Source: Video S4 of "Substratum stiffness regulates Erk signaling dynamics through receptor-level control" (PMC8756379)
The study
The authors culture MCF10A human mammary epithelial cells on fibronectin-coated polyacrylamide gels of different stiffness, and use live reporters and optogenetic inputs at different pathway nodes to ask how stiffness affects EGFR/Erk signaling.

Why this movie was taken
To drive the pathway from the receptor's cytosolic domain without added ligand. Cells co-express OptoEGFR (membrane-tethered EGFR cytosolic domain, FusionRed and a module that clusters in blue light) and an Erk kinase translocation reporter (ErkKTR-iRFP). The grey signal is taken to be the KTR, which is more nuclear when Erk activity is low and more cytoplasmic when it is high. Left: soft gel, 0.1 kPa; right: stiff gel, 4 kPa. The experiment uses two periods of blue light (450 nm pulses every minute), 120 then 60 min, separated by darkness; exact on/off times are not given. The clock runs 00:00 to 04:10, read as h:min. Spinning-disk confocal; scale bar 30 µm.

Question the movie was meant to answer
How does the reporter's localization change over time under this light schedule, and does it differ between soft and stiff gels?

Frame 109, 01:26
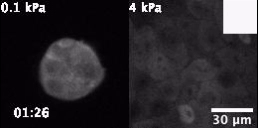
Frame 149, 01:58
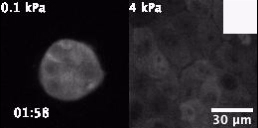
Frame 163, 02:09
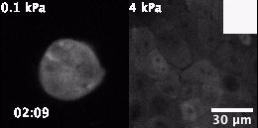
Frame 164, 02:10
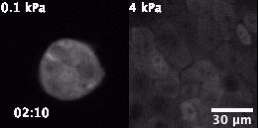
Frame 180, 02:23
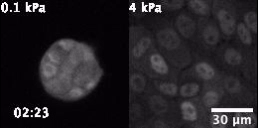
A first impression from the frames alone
At equal time in light, the second response looks less adapted than the first. Seen: about 60 min into pulse 1 (01:10) many stiff-gel nuclei have blended back to balance, including the upper cell and the right-hand cell that overshot. At 60 min into pulse 2 (03:39-03:40) the same upper cell, the right-hand cell and several others are still distinct dark holes. The second response is weaker at its peak yet seems more sustained. Inference: a smaller Erk surge may induce less negative feedback, or feedback already at a raised level removes the overshoot-and-adapt shape. A simple time shift from the later onset could explain part of it. Loss of signaling capacity alone would predict a weaker response at all times, so this would be informative about the memory.

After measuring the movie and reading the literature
Second light pulse mostly returns to plateau
On the stiff gel the second light pulse lacks the early burst of Erk signalling in all 15 cells measured and climbs late to roughly the earlier plateau, which is enough to explain most of why it looks "less adapted" at one hour; the paper already plots this shape.

What could not be tested comes first: no other opened movie has two light pulses, and neither feedback nor the light-driven receptor can be seen here. The cause is therefore inference; only the kinetics are measured, in 15 stiff-gel cells of one field.

The dark nuclei are real. At 55-59.5 min of light the cytoplasm-to-nucleus ratio is higher in the second pulse in 11 of 15 cells (median 1.33 vs 1.19, p=0.073), and in 10 of 12 once edge cells are left out (p=0.027). It leans on cells D and M: without them, 9 of 13, p=0.19. Four cells clearly go the other way, and the right-hand cell F had not blended back in pulse 1 as the first reader thought.

The second response also starts and peaks later and is weaker: its peak is lower in 15 of 15, and onset is later in 13 to 15 of 15 depending on threshold. When pulse 1 is read at the same delay after onset, the second pulse is higher in 8 of 15 (p=0.60-0.98 over four thresholds). Intervals are wide (-0.34 to 0.14), so this fails to show a difference and does not prove equality. By the end of pulse 2, 11 of 15 cells are within 15% of their own first-pulse plateau; D, M and H exceed it by 26-44%.

One measurement favours the reader: counted from its own peak, the second response declines more slowly in 10 of 11 cells (p=0.003). A peak barely above plateau has little to lose, which may be all this means; slopes at the same time in light do not differ (p=0.89). A dip near 60 min of pulse 1 sharpens the contrast in E and B, but not significantly overall (10 of 15, p=0.17). The soft cluster is mixed. Focus does not explain the effect.

My reading: the second pulse lacks the overshoot, starts late and mostly climbs to the usual plateau (about 70%). Lingering feedback is a plausible cause; weaker optogenetic input is another.

The paper reports this shape: a return to steady state without a second transient peak. In Fig 4F the 30-cell stiff mean is about 1.0 at 60 min of pulse 1 and about 0.95 at the end of pulse 2, by eye, so this field's excess is not general. Lower peaks on restimulation are known for ligand pulses. What is left as new is small: per-cell delay and three high cells.

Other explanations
1. Smaller surge induces less feedback, so signalling is truly more sustained. For: slower fall from peak 10/11, p=0.003; D, M, H. Against: no significant difference after alignment, same late slopes (p=0.89), plateau level in 11/15. Not excluded; about 15%.
2. Pure time shift. For: later onset; accounts for the 60 min level. Against: lower peak in 15/15. About 5% alone; a component of the best explanation.
3. Reduced optogenetic input (Cry2 or receptor). For: late, low response; pEGFR blot mean falls between 60 and 120 min of light (Fig 4D). Against: plateau is regained. A rival cause for the lost peak, about 25%.
4. Focus, bleaching, masks. Against: texture index similar, ratio measure, five mask settings agree. About 5%.

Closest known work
Nearest: PMC8756379 (source; passages opened): same experiment, lost second peak and return to steady state. Left over: per-cell onset delay, slower decline from peak, and the cells ending above their plateau, none of it shown to be general.
PMC4670727, Ryu 2015 (passages opened): PC-12; a second 3 min ligand pulse after 10 min gives a lower Erk peak, restored after 20 min; multi-pulse desensitisation over hours. Same: earlier stimulation lowers the next peak. Differs: ligand, short pulses, cell type.
PMC6864398, Blum 2019 (passages opened): multi-pulse EGF/NGF desensitisation; later FGF2 pulses change response shape. Differs: ligand.
PMC9189677, Dessauges 2022 (passages opened): light-driven FGFR without ectodomain gives sustained, oscillatory Erk with feedback. Differs: in the passages read, no long pulse, gap and second pulse.

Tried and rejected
Automatic tracking slid off D and M; discarded, positions re-entered by hand. An earlier draft said the difference "vanishes" on onset alignment and that onset is later in all cells; both narrowed after a check. The draft's statement that the soft cluster goes the other way was narrowed after a check. The dip as a general explanation is not significant (p=0.17), and its correlation with the excess (rho 0.75) shares a term, so it is not used as proof. About every fifth frame is a duplicate; tests use cells, not frames, as units. Figure files could not be found for digitising, so figure values are by eye. Cannot be run here: a 120 min second pulse, feedback markers, OptoEGFR readout, first-pulse response at matched low amplitude.

